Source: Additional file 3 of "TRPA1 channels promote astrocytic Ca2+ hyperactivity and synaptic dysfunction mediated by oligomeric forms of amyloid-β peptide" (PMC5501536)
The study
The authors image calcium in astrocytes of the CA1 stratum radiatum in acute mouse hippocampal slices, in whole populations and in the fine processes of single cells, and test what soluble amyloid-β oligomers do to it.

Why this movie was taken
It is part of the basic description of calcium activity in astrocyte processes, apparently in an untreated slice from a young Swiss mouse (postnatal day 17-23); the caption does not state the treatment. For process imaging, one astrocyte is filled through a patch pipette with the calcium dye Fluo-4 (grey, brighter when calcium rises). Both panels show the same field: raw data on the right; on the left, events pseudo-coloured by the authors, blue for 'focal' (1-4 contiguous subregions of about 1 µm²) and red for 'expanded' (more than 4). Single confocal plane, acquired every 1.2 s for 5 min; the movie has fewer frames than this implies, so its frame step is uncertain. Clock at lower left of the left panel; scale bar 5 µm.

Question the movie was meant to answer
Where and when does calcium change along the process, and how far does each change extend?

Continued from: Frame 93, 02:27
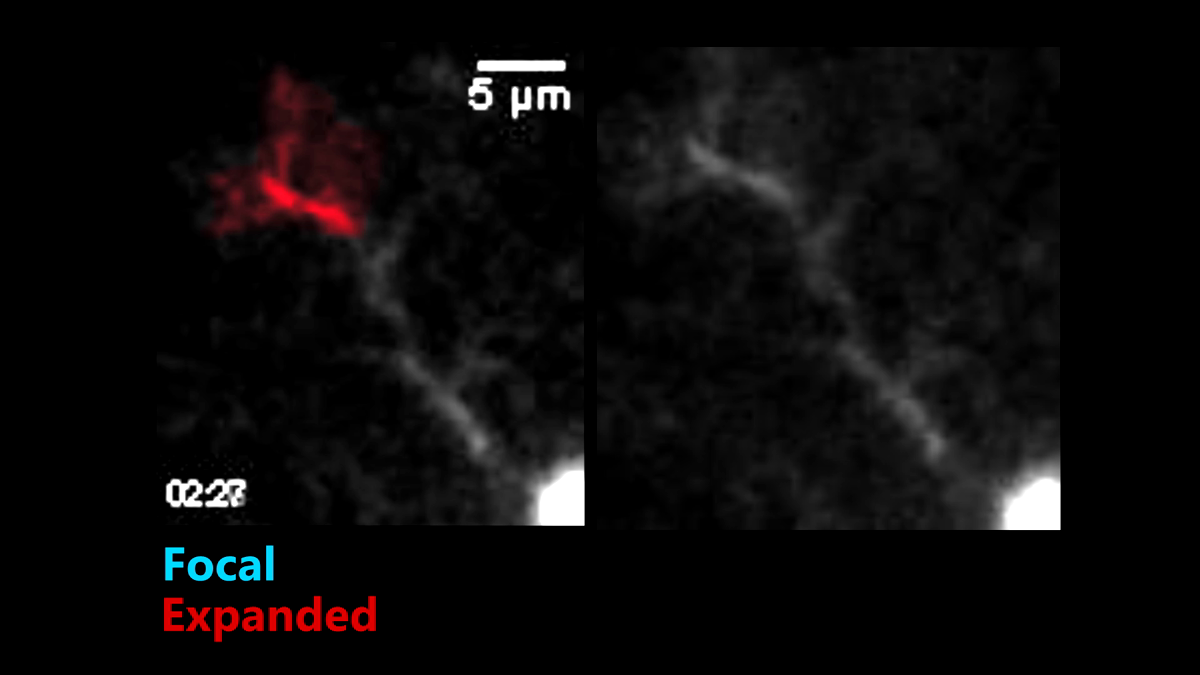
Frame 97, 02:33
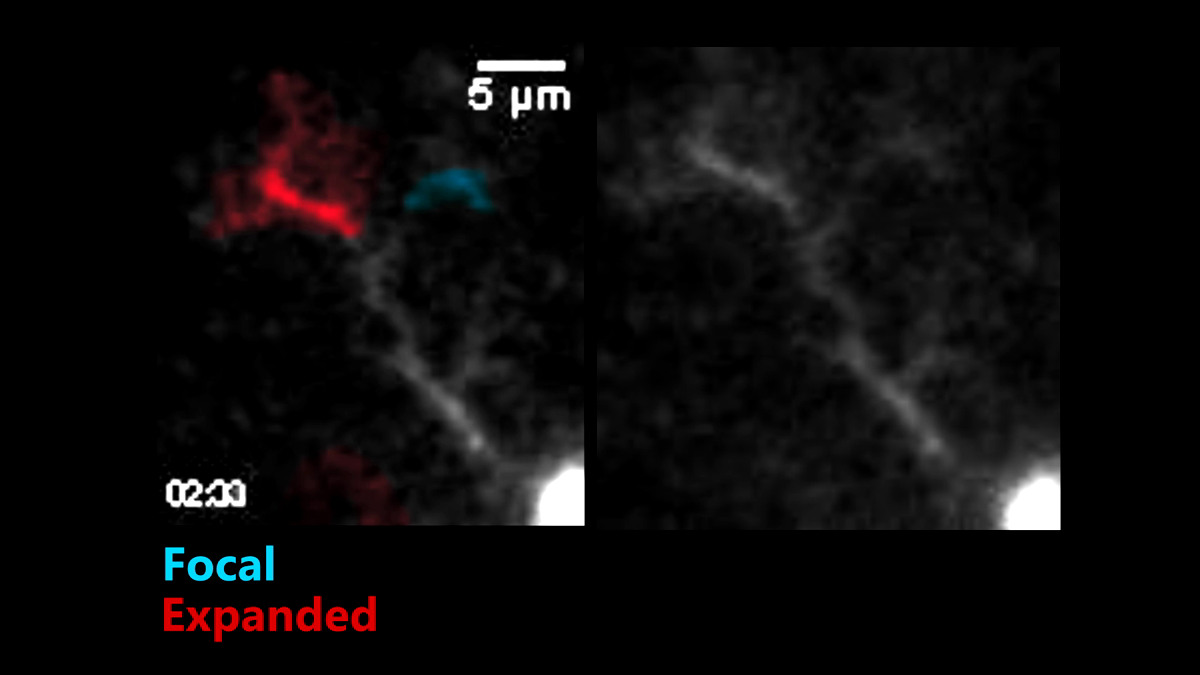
The distal limb stays elevated, now about 29 s after its rise began, while calcium rises recur at sites used before. Raw Fluo-4 in the limb looks slightly weaker than at 02:27, but within its flicker, so clearance is not yet clearly winning.

From 02:29 an expanded event about 7 µm wide occupies almost the same neuropil territory as the 02:19 event, cut off by the field edge. Raw Fluo-4 there rises and falls again within about 5 s, and by 02:33 it is much fainter. Onsets about 10 s apart show that the same branchlets can release or admit calcium again soon after clearing it. A matching outline could partly come from a fixed analysis region, but the raw signal itself repeats.

At 02:33 a focal event appears at the end of the fork's other limb, about 4 µm from the active limb's territory, covering the place marked at 00:39 and 00:46. Raw Fluo-4 there rises by half or more, so this is probably a preferred site of that limb. The gap to the active limb carries no mark, favouring a separate local trigger, although a subthreshold link is possible. The mark is about 5 µm long, so it may overstate the active area.

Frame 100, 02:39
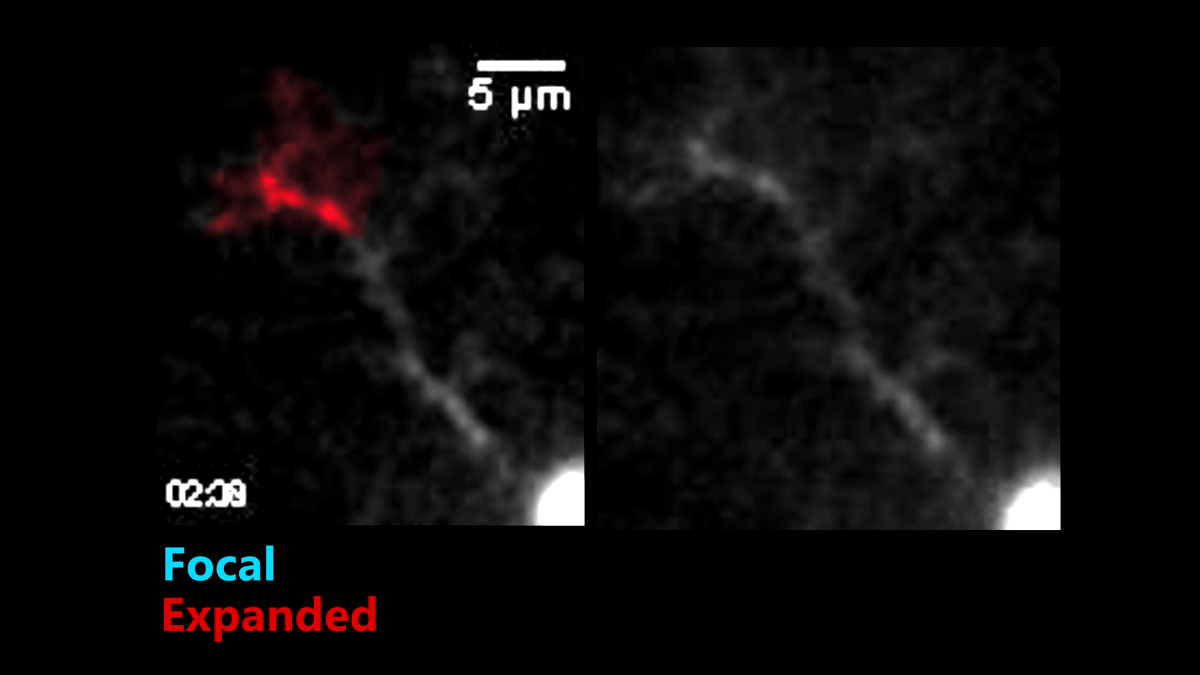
The astrocyte clears its two short calcium rises, and the distal limb now begins to look weaker about 35 s after its rise started. The expanded event near the soma is gone in the first view after 02:33. The focal event at the end of the fork's other limb persists through about 02:37 and has cleared by 02:39, so here the smaller territory stays active later than the larger one's fading end. Extent and duration again seem to be set separately, probably by each site's own balance of release or entry against pumping.

In the limb, raw Fluo-4 turns from a continuous streak at 02:33 into two brighter patches with a dimmer stretch between them by 02:39, and the surrounding haze thins. Clearance may be gaining unevenly, with release or entry lingering at those patches, but thicker segments holding more dye would look similar. The shaft is slightly dimmer too, so part of the drop could be focus or noise. The fork carries no mark but still sits roughly a quarter above rest, so some of the limb's calcium or IP3 is probably still reaching it; the shaft below shows little rise.

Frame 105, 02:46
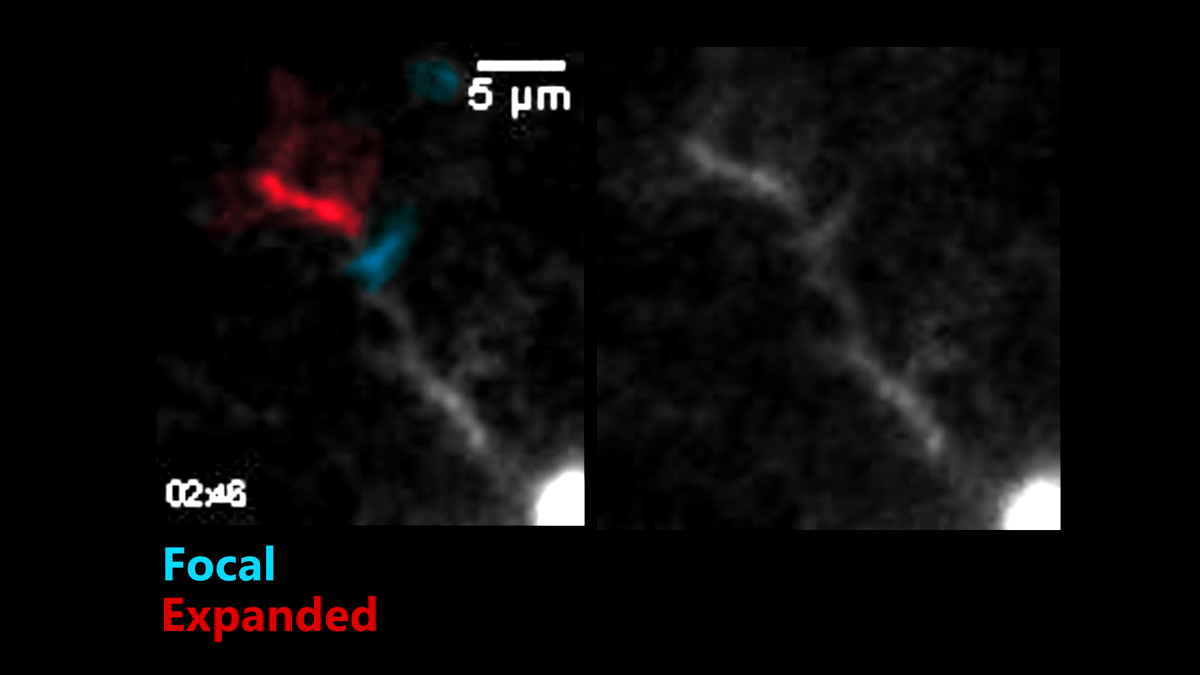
The fork now has its own calcium rise, right beside the distal limb that has been elevated for about 42 s. A focal event about 5 µm long is marked at 02:46 over the fork and the base of its other limb. Raw Fluo-4 there builds from about 02:43, so calcium probably accumulates over a few seconds. The soma and neighbouring tissue do not sharpen with it, which makes focus a weaker explanation. Because the site almost touches the active limb and had already been raised by it, calcium or IP3 diffusing from the limb may have triggered the fork. A fresh local input is equally possible.

The limb strengthens again by roughly 10% between 02:39 and 02:46 and its core is once more a continuous streak, so the patchiness at 02:39 was not steady clearance. Its outer continuation has lost about half of its rise while the limb has lost about a quarter, perhaps because thin branches clear faster.

Two other focal sites, about 6 µm apart, fire in succession. The first, at 02:42 to 02:43, is the site at the other limb's end that was active at 02:33. The next, from about 02:45, is the far site seen at 02:18. Both have fired before, so separate preferred sites seem likelier than a wave.

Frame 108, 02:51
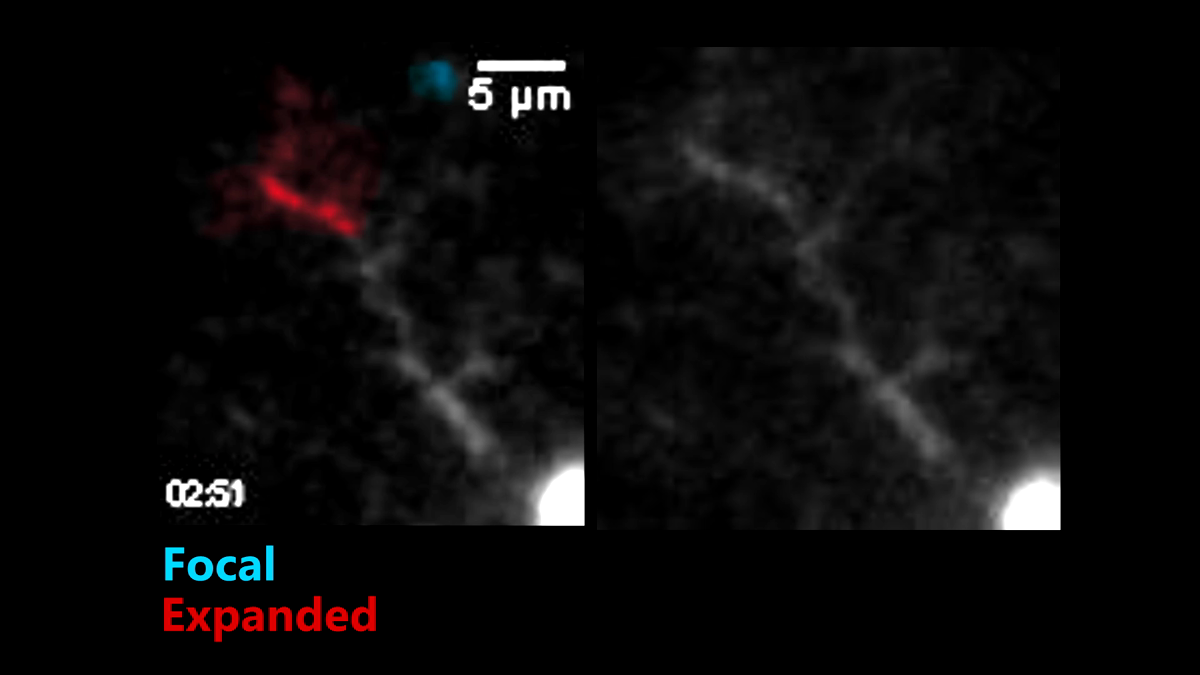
The fork clears its calcium rise within about 5 s of being marked, while the neighbouring distal limb stays elevated but drops sharply, about 47 s after its own rise began. The focal event is still strong through about 02:49 and gone by 02:51, when raw Fluo-4 shows only the faint outline of the forked process. Steady spill from the limb alone should have held the fork up longer, so a brief local release or entry, quickly pumped away, is likelier. A short pulse of calcium or IP3 from the limb could still have triggered it. The shaft just below is not marked but brightens slightly during the event, so the fork's rise probably also spread a little with loss.

In these 5 s the limb loses about two fifths of its remaining elevation, its fastest fall so far, so release or entry there has probably fallen well behind pumping. The shaft near the soma does not dim with it, which makes a focus shift a poor explanation.

The focal site beyond the other limb persists for at least 6 s, its mark slightly stronger by 02:51, outlasting the fork event and supporting separate control. The side branchlet near the soma is about twice as bright as early in the recording, and the shaft at its base is also brighter, so an unmarked local calcium rise is possible there.

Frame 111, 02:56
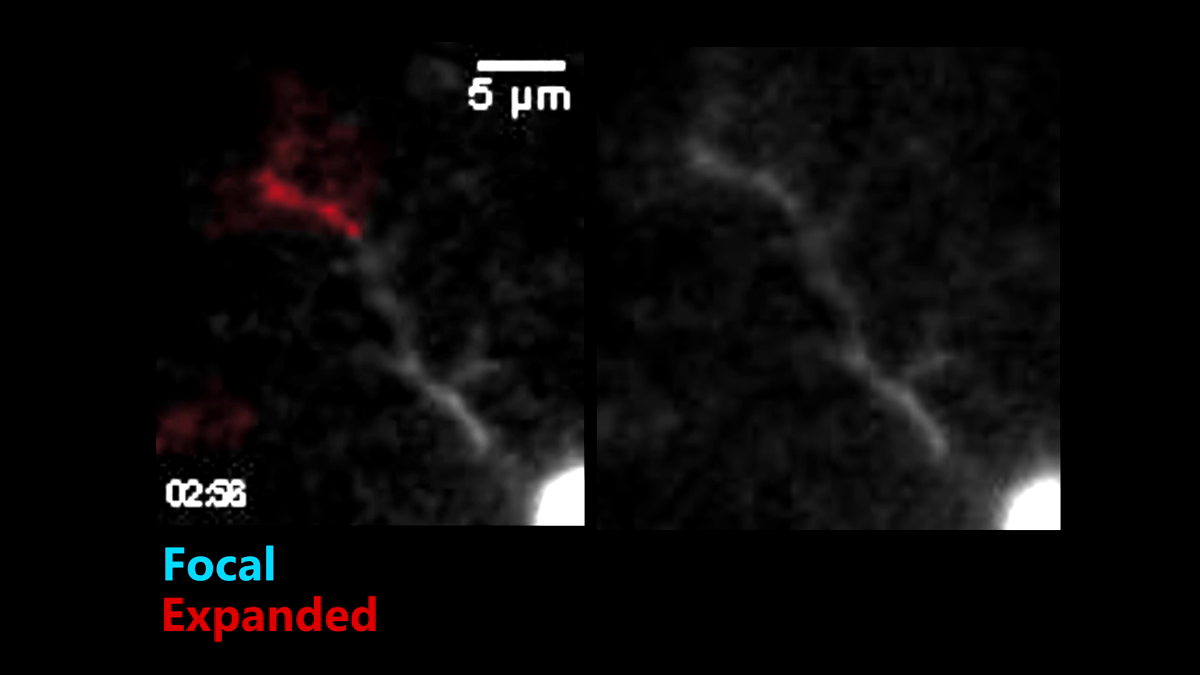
The astrocyte begins another expanded calcium rise far from its main process, while the distal limb very slowly recovers about 52 s after its own rise began. By about 02:54 a territory at least 5 µm wide, cut off by the field edge, is active some 9 µm from the shaft and persists at 02:56. The neuropil between them carries no mark, so separate release or entry in unresolved branchlets is likelier than spread from the shaft. A source outside the field, or in a dye-coupled neighbour, remains possible.

The limb's mark dims gradually, consistent with pumps gaining ground, but raw Fluo-4 still shows a continuous streak, so recovery is incomplete.

The focal site beyond the other limb has cleared by 02:52. That limb then shows as a thin, unmarked curve toward the site, clearest near 02:54, supporting an anatomical link. It fades as the fork blurs, so focus probably explains its visibility better than a calcium rise.

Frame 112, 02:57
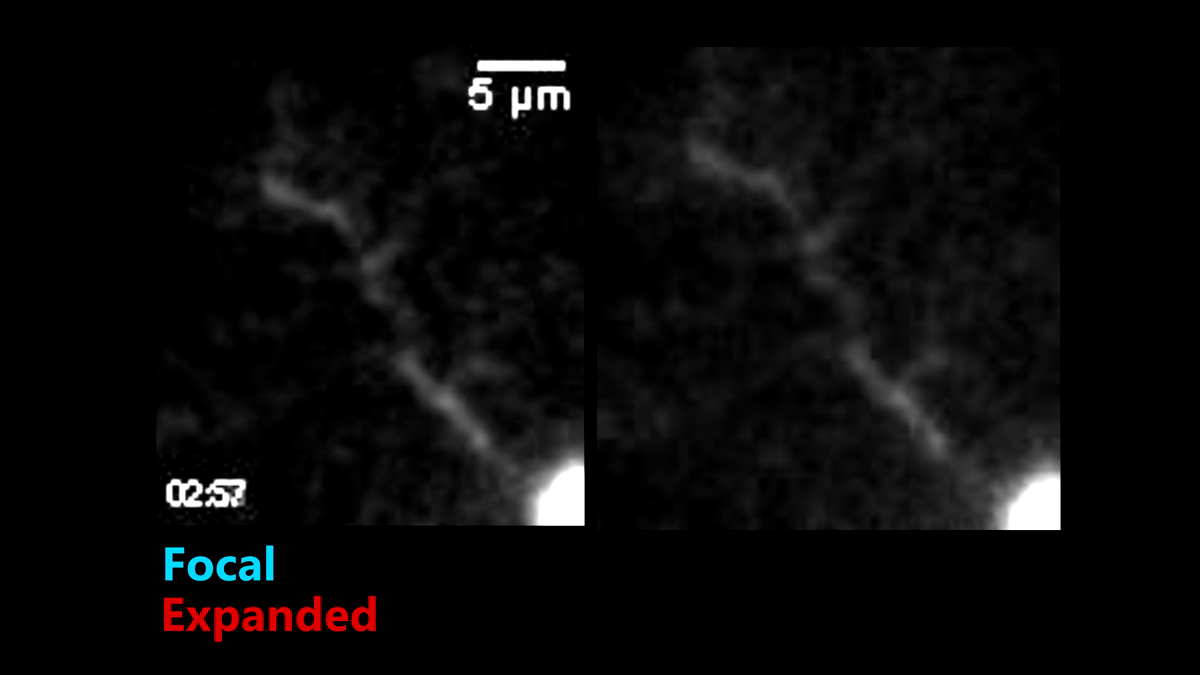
The distal limb's expanded calcium rise drops below the authors' detection limit at 02:57, about 53 s after it began, but the limb has probably not finished recovering. Its mark vanishes in about a second, while raw Fluo-4 dims only slightly and still shows a continuous streak, so the slow decline has more likely crossed a threshold than ended abruptly. Pumps now seem to outpace release or entry. The remaining signal may be leftover calcium, or dye in a limb now better focused.

The expanded event at the field edge loses its mark in the same step, after roughly 3 s, leaving a faint haze. Two distant sites ending together could be chance, but a small focus change or the event detection could contribute, so shared biological control need not be assumed.

The fork and the base of its other limb sharpen without a mark while the shaft below blurs, which fits a focus shift better than a new rise.

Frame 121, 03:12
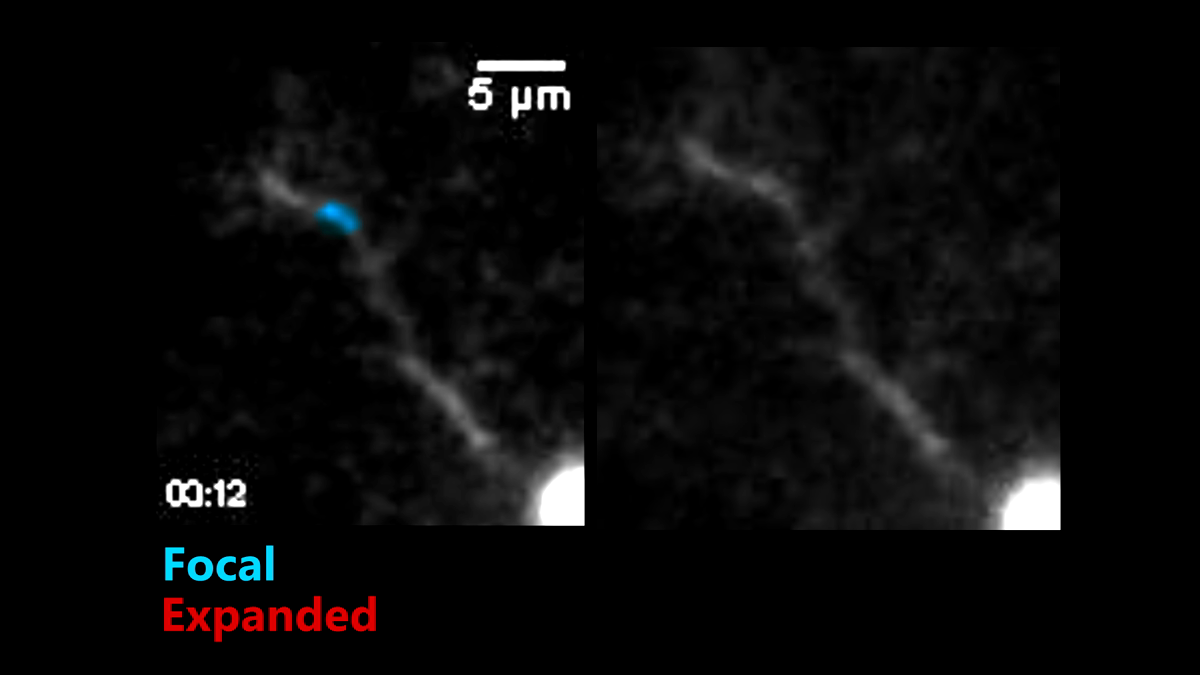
The distal limb rises again as a whole, though only a small part of it is marked. After the expanded event dropped below detection, raw Fluo-4 in the limb sinks a little further until about 03:02, then climbs by roughly 30% to 03:12. The continuation beyond the bend and the haze beside it brighten together with the limb, while the shaft near the soma does not, so a second calcium rise in the same territory is likelier than a focus shift. It starts from a level still about twice the original rest, so the first rise had not fully cleared.

No event is marked anywhere from 02:57 until 03:12. Then a stretch about 2.5 µm long is marked between the outer bend and the fork, close to the 01:54 focal site, where raw Fluo-4 is high but no higher than in the rest of the limb. The label 'focal' probably understates how far this rise extends; the detection may respond to a brief local peak on top of a broad, slow one.

The second rise is weaker than the first. Stores partly emptied, or IP3 receptors still desensitised, by the long event could limit it, but a weaker local input would also do so.

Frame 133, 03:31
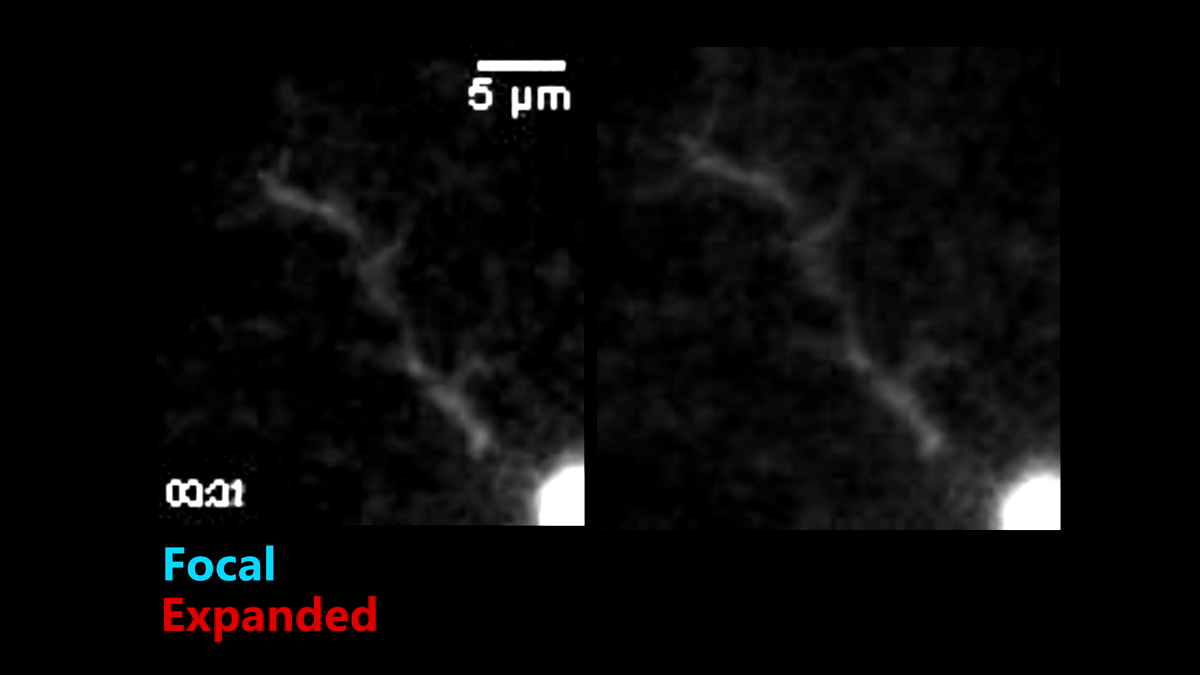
The distal limb completes its second broad rise and then clears much of it. Raw Fluo-4 in the limb, its outer continuation and the surrounding haze stays high until about 03:25, with the fork joining in near 03:18 to 03:22, again later than the limb. By 03:31 the limb has lost roughly a quarter of its signal, and the continuation and fork have fallen back most of the way toward rest. As in the first rise, the territory acts together and the fork follows weakly, which fits calcium or IP3 spreading inward with loss.

Only a small part of this carries a mark. The 03:12 focal event has cleared by 03:15, the limb is unmarked to about 03:22, and almost the same 2.5-3 µm stretch is marked from 03:25 to 03:28. Raw Fluo-4 hardly changes at the site itself, so the two marks may be peaks in detection on one long rise rather than two separate releases. The stretch was also active near 01:54 and could still be a preferred site, with clustered IP3 receptors or a membrane patch facing an active synapse. The matching outline may partly reflect a fixed analysis region.

A second rise within a minute or so of the first peak shows that the local calcium source was not exhausted.

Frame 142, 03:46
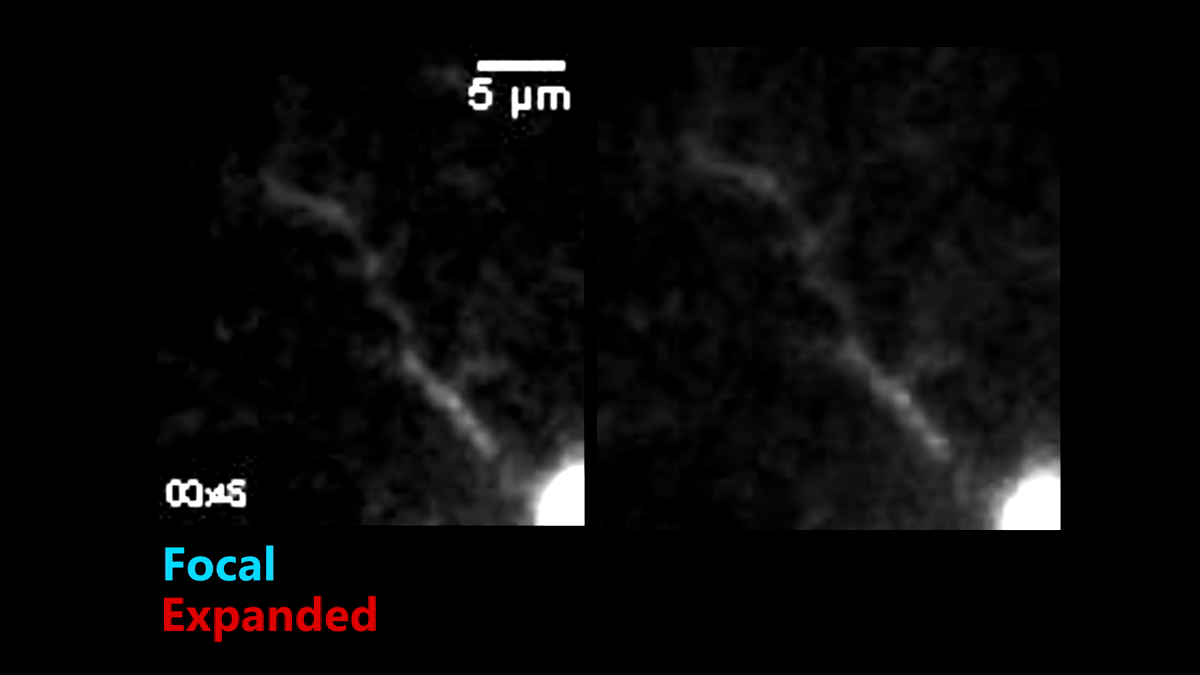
The astrocyte's marked calcium activity leaves the distal limb and appears as two small focal rises on opposite sides of the process. The first, about 2 µm across and about 7 µm from the shaft, is marked from 03:34 to 03:38 at nearly constant strength and has cleared by 03:40. The second, only about 1 µm across, is marked in a single frame at 03:44, inside the territory at the end of the fork's other limb that fired at 00:39, 00:46, 02:33 and 02:42, and is gone by 03:46. They lie about 14 µm apart with a quiet process between them, so separate local release or entry is likelier than a wave. Neither clearly lifts raw Fluo-4, so both rest on detection, though the repeated use of the second place makes chance less likely there.

In the distal limb the second rise finishes clearing. The haze, the outer continuation and the fork are back near their levels before the first expanded event, but the limb's core settles about 60% above it. Calcium may be held higher there, or the core may now lie better in focus.

By 03:46 the shaft near the soma is brighter and more beaded, and the soma's saturated outline is slightly larger too. A small focus shift or a rise near the soma could produce both.

